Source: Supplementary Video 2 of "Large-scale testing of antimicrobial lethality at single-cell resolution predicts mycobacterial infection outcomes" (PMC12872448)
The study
The authors develop a large-scale live-cell imaging method (Antimicrobial Single-Cell Testing) that follows single mycobacteria during antibiotic exposure, and ask how killing differs between drugs and strains and whether it relates to treatment outcome.

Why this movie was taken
It is part of the checks on propidium iodide (PI) as a viability marker. PI is a fluorescent dye that cannot enter intact cells and accumulates when the membrane is disrupted; the authors use it as a proxy for death. Mycobacterium abscessus laboratory strain ATCC-19977 was treated for 24 h with imipenem, a drug targeting cell wall synthesis, at the study's lower concentration (listed as 37.7 µg/ml), then washed and imaged without antibiotic for 24 h with a 100x objective. Single panel: grey is brightfield; red is taken to be PI fluorescence (no colour key is given for this movie). The printed clock runs from 0:00 h to 24:00 h over 73 frames, about 20 min apart if evenly spaced. Scale bar 10 µm.

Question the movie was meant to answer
After the antibiotic is removed, what do PI-positive and PI-negative bacteria each do over the next 24 h?

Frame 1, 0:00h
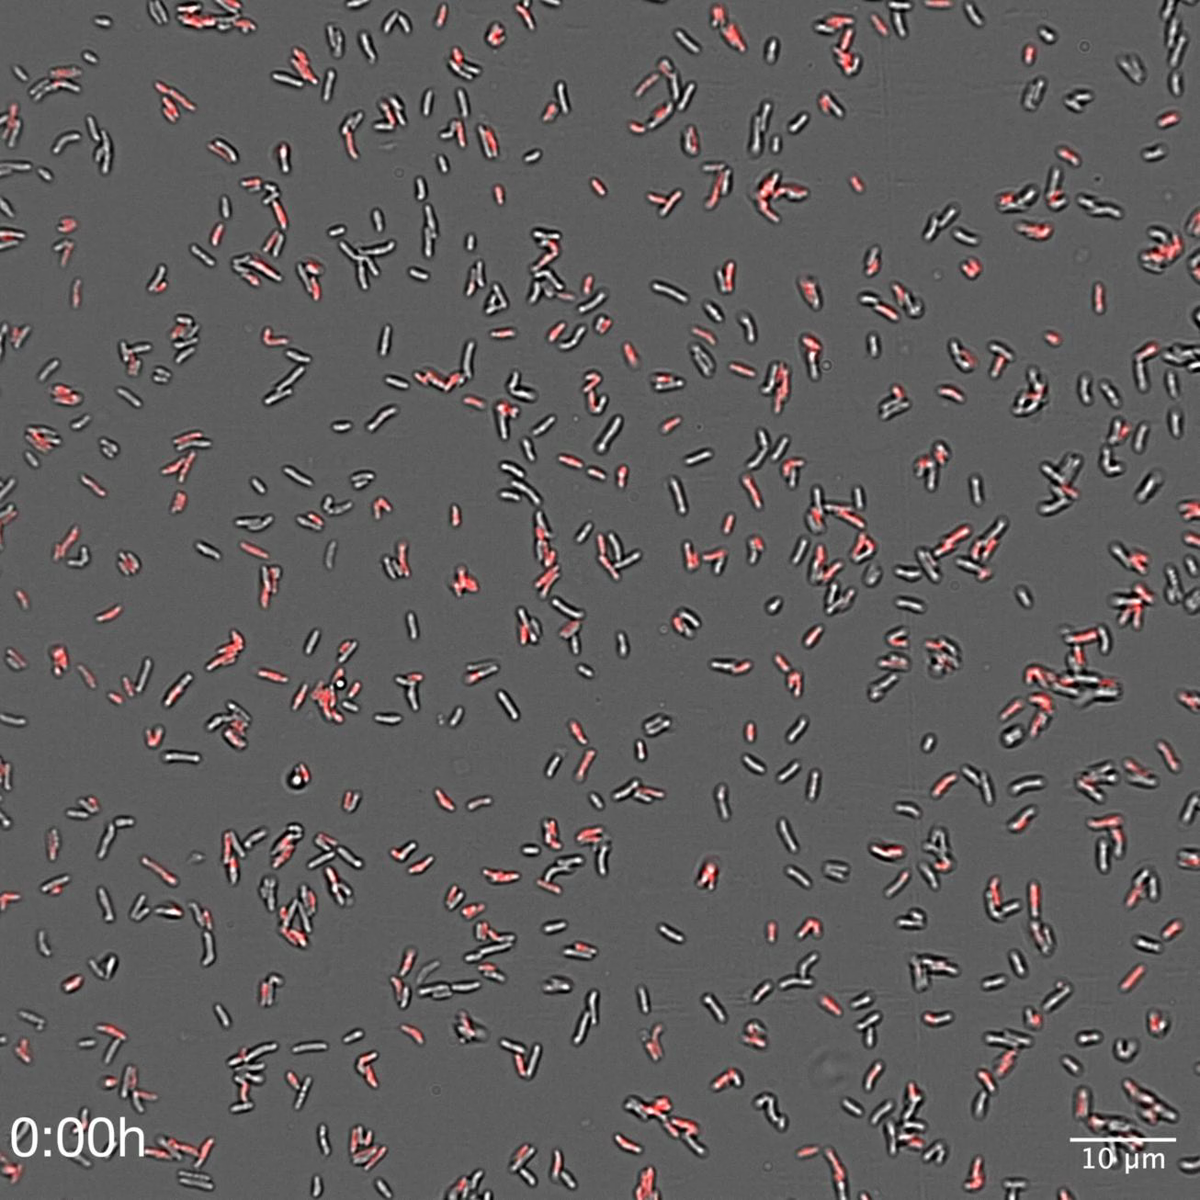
These are *Mycobacterium abscessus* rods, each enclosed by a membrane, a peptidoglycan-arabinogalactan wall and an outer mycolic acid layer. Mycobacteria elongate by inserting new wall near their poles, then divide at a septum, and daughters often snap into a V while still joined. Imipenem, a carbapenem, blocks the transpeptidases that crosslink peptidoglycan, including the L,D-transpeptidases on which this species relies heavily [PMC11823594]. Continued wall remodelling without crosslinking can weaken the envelope until the membrane fails. PI then enters and binds nucleic acid, so it reports lost membrane integrity, not death itself. With the drug washed out, regrowth can test that proxy: can any PI-positive cell grow, and does every PI-negative cell survive?

After 24 h of imipenem, the population is split. A large minority, about a third of well-isolated rods and perhaps 40% once crowded groups are included, has taken up PI, while the rest still exclude it. Both kinds lie side by side, even within V- or L-shaped groups that are probably recent sisters, so the same exposure has breached some envelopes and spared their neighbours. Most cells, including many PI-positive ones, remain short rods about 2-3.5 µm long, so permeabilization has not generally destroyed the wall's shape. Whether the PI-negative rods are viable, dormant or already doomed cannot be told from this frame.

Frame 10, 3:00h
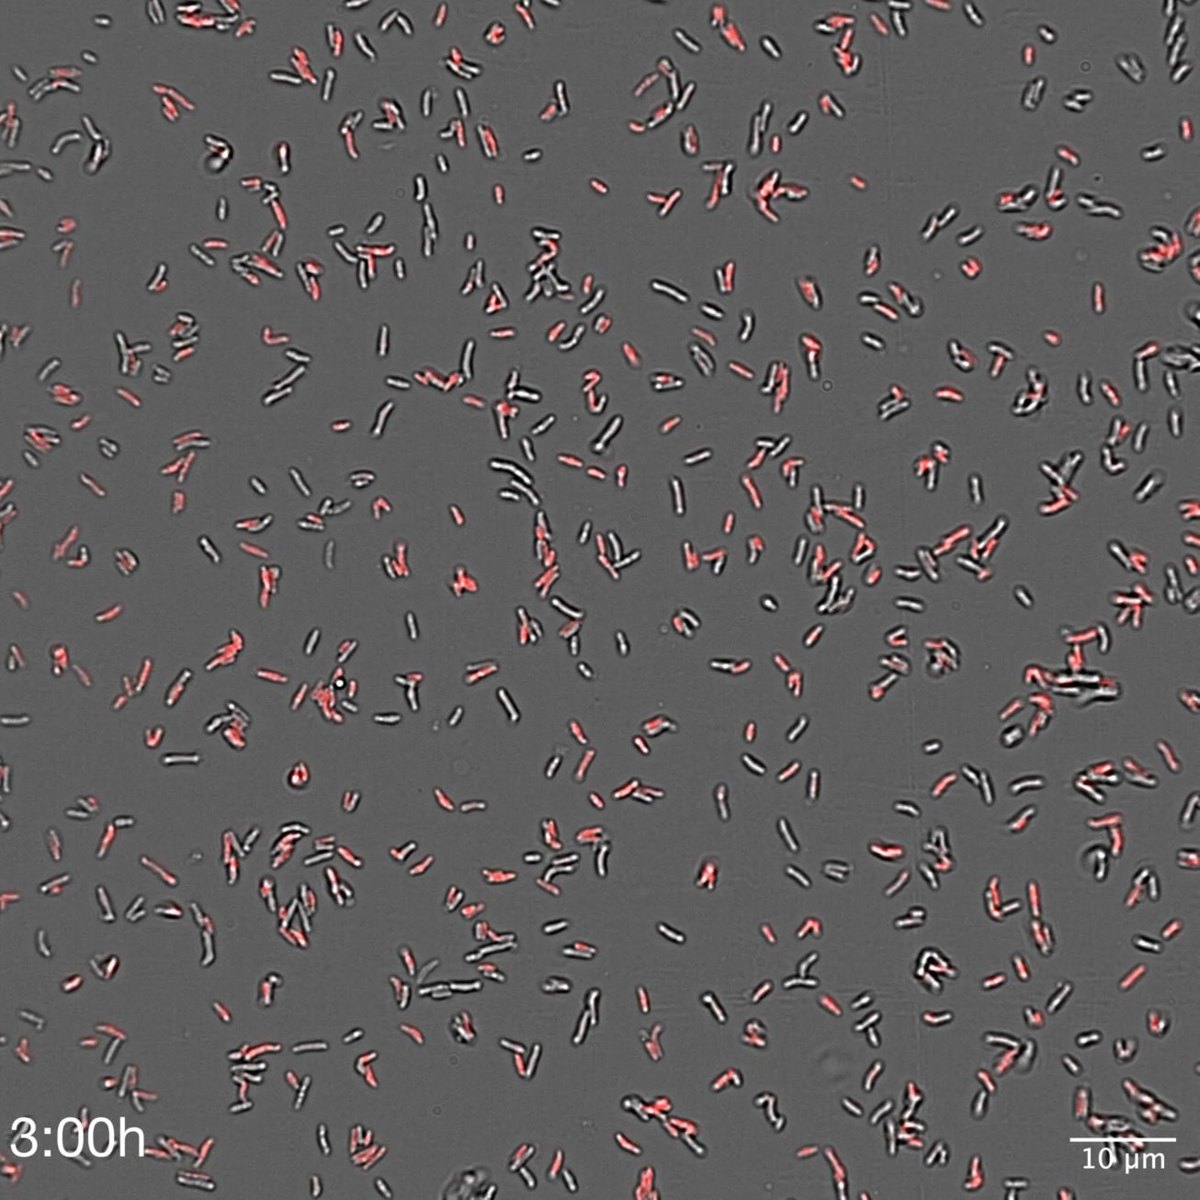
Two opposite responses are already under way after washout: damage keeps spreading, while a few cells have resumed growth. Scattered rods that excluded PI at 0 h have taken it up, many within the first 1-2 h, including isolated single cells and members of small groups; among well-isolated dark rods, about one in six stains in these 3 h. Most kept their length and rod shape, so their membranes became permeable without the cell bursting. Probably these cells left treatment with poorly crosslinked or imbalanced walls and could not repair them in time. Residual bound drug, or membranes already leaking slowly at washout, could give the same delay. PI-negative at washout therefore did not mean undamaged.

A curved PI-negative rod near the centre lengthens steadily from the first hour, from about 2.5 to over 4 µm by 3 h, beside two unchanged PI-negative neighbours. Its wall synthesis must have restarted almost as soon as imipenem was removed, so lag can be very short. An unstained rod in a pair at upper left also lengthens and folds by 3 h, and one near the left edge extends. Most other PI-negative rods do not change length; three hours is too short to tell lag from arrest. Cells already PI-positive stay stained, and I see none elongating or dividing.

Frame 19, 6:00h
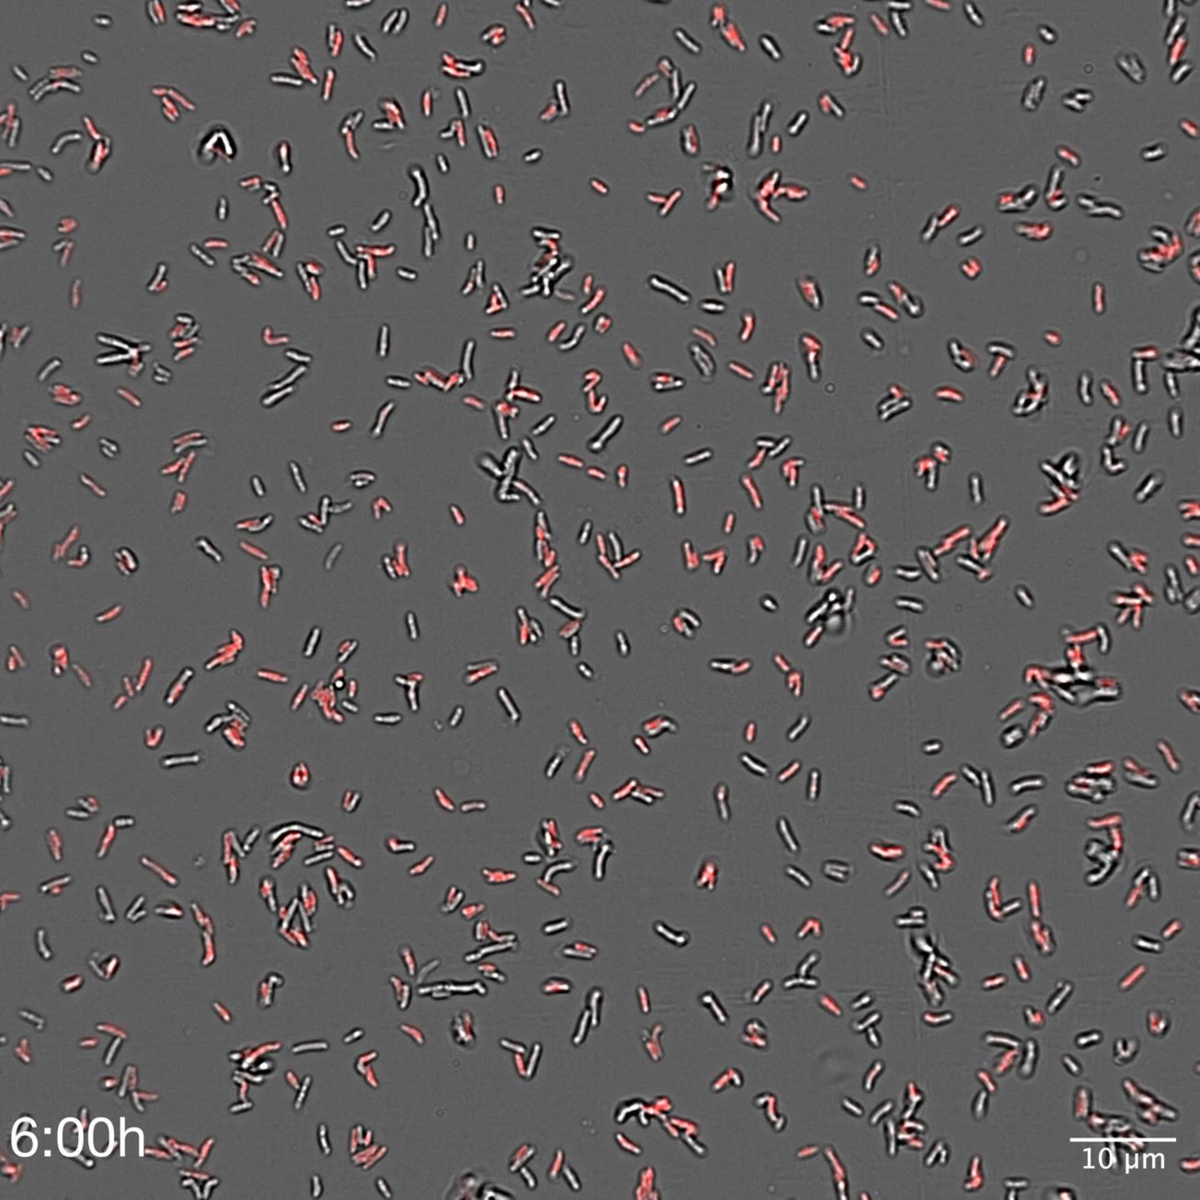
A small minority of PI-negative cells is growing and now dividing, while most of the population stays still. The clearest case is the curved rod near the centre that had been lengthening: between 3:00 and 3:20 h it folds sharply at its middle into a hairpin of two equal arms, which then lengthen and become a small cluster by 6 h. Slow lengthening followed by a sudden mid-cell fold fits septation and V-snapping, the fast mechanical separation known in other mycobacteria [PMC4999543], so this cell has probably restored enough crosslinked wall both to bear turgor and to divide. The curved PI-negative rod touching it does neither, so neighbours with the same history differ. A rod near the left edge likewise splits into two lengthening arms by 4 h, and one compact, dark-rimmed group from 3 h opens into a longer cluster. Other crowded groups pile up out of focus, which hides individual divisions.

Delayed membrane failure continues alongside this: a dozen or so fairly isolated rods stain between about 3:40 and 5:40 h without bursting. I see no already-stained cell growing. Most PI-negative rods neither stain nor lengthen, so excluding PI still does not predict prompt regrowth.

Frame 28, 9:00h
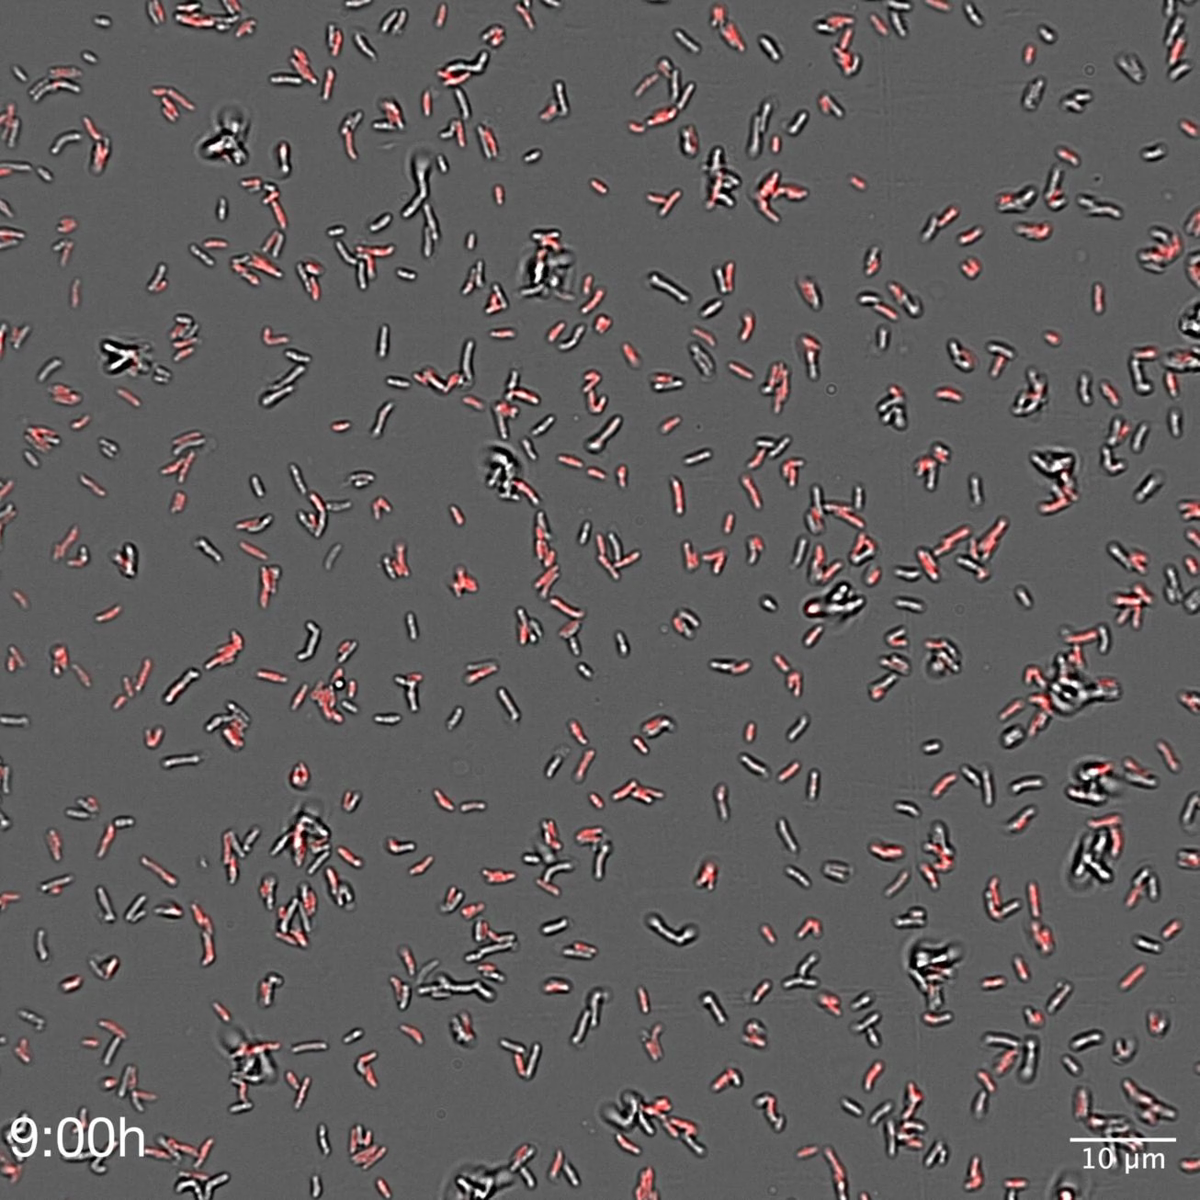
Outgrowth is now clearer, but it is still confined to a minority of cells that exclude PI. An isolated PI-negative rod with no neighbours to confuse the reading, about 3.3 µm long at washout and near 4 µm at 6 h, exceeds 5 µm by 9 h and becomes bent. Its bend lies where its old end was. Another isolated rod, left of centre, shows the same thing at both ends: its original part stays straight and much the same length while new tips extend from each pole at an angle. Growth is therefore polar, as expected for mycobacteria, and these kinks mark joins between old and new wall rather than divisions.

Several growing groups spread their arms and then fold into compact, dark-rimmed piles; the central cluster described earlier lies as parallel bundles until about 8 h and is a pile by 9 h. Gradual extension ending in sudden rearrangement suggests that sisters stay attached, perhaps through their waxy envelopes, and buckle or snap as they grow, so early microcolonies build upward out of focus. Individual divisions can no longer be counted there.

The static curved rod at the base of the central cluster becomes PI-positive from about 6:40 h, so one of two adjacent cells founds a colony while the other fails. Isolated PI-positive rods keep their length and place; those touching growing clusters are only pushed aside. New staining is sparser than before, and many PI-negative rods remain static, so recovery is strongly unsynchronized.

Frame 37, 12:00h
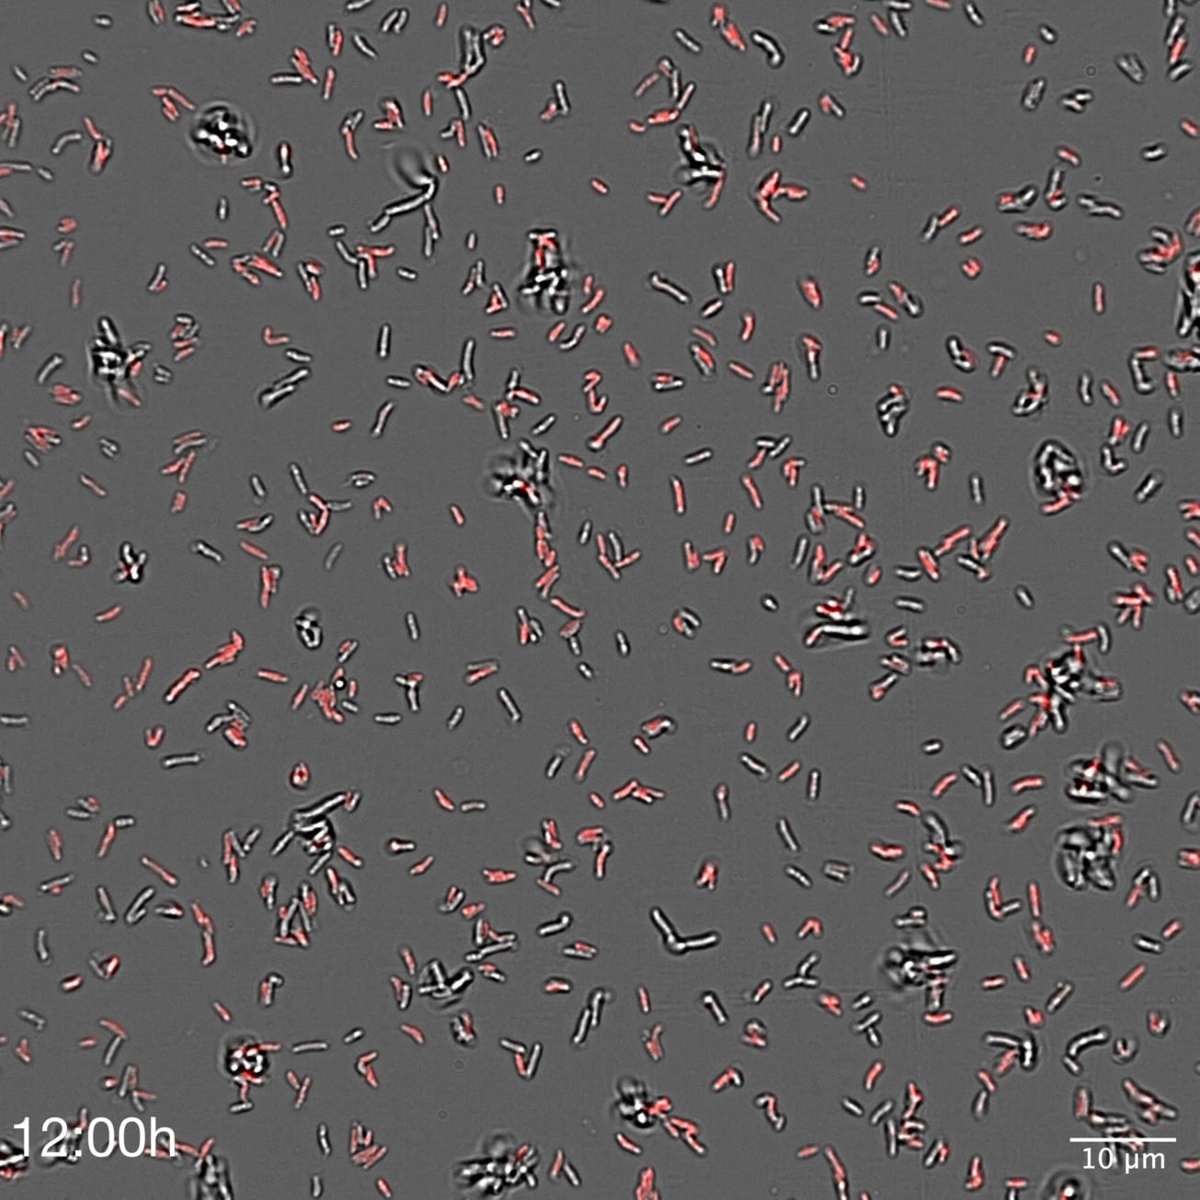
The recovering minority keeps elongating, and more lineages show signs of division. The isolated PI-negative rod described at 9 h reaches roughly 7 µm by about 11:20 h, still bent at its old end; its raised tips then lie flat, and it appears as two straight arms meeting at an open angle. By 12:00 h a rounded knob has formed at the vertex. A division site there would explain the knob, but the bend itself came from angled polar growth, so it is not evidence of V-snapping. The rod left of centre that had extended from both poles is clearer: between 10:20 and 10:40 h its chain folds abruptly into a closed ring-like bundle, as expected if a septum splits and the joints snap. Larger groups alternately extend arms and collapse into piles. A few other rods begin to lengthen only now, such as one near the top edge from about 10 h, consistent with variable lag.

Membrane failure has not ended: several PI-negative rods stain at around 10 h or later, including isolated ones that keep their shape. Nearly half a day after washout, a non-growing, PI-excluding cell may therefore still be lagging or failing slowly. Stained cells appear within growing piles, but overlap prevents me from telling carried corpses from new deaths. No isolated PI-positive rod visibly grows.

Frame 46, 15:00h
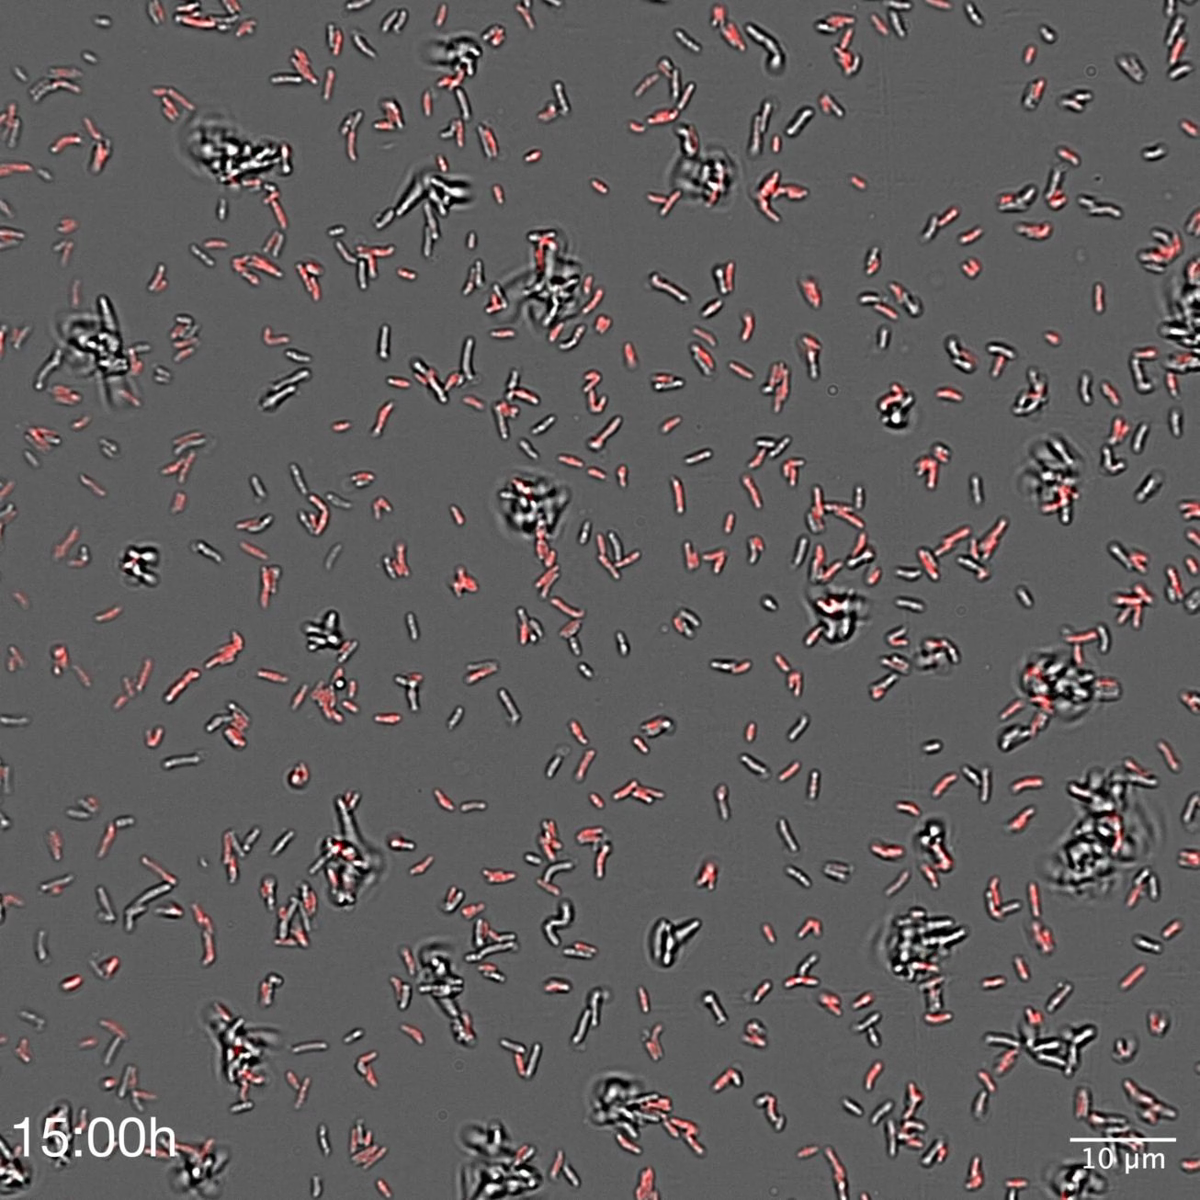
Survivors have moved into repeated growth, division and folding. In the isolated PI-negative lineage, two separate pole ends become visible at the vertex of the V by 13:00 h, good evidence that it has divided there. One arm then kinks sharply at about 13:20 h and folds back by 14:00 h, making a small bundle with the other arm still projecting. One arm folds before the other, so the sisters probably divide out of step, as mycobacteria's unequal poles often cause in other work. Restored wall synthesis thus seems to sustain more than one division cycle. Established microcolonies also expand, and two neighbouring piles meet by 15:00 h.

Recruitment from lag continues: a short rod near the isolated lineage becomes a longer, S-shaped chain, and a curved chain opens into several arms. Meanwhile, scattered static PI-negative rods newly stain while keeping their shape, so late membrane failure and late recovery still overlap. Stained cells persist in growing piles, but changing focus and overlap hide when they died. No isolated PI-positive rod visibly grows, which supports PI as a marker of non-recovery here.

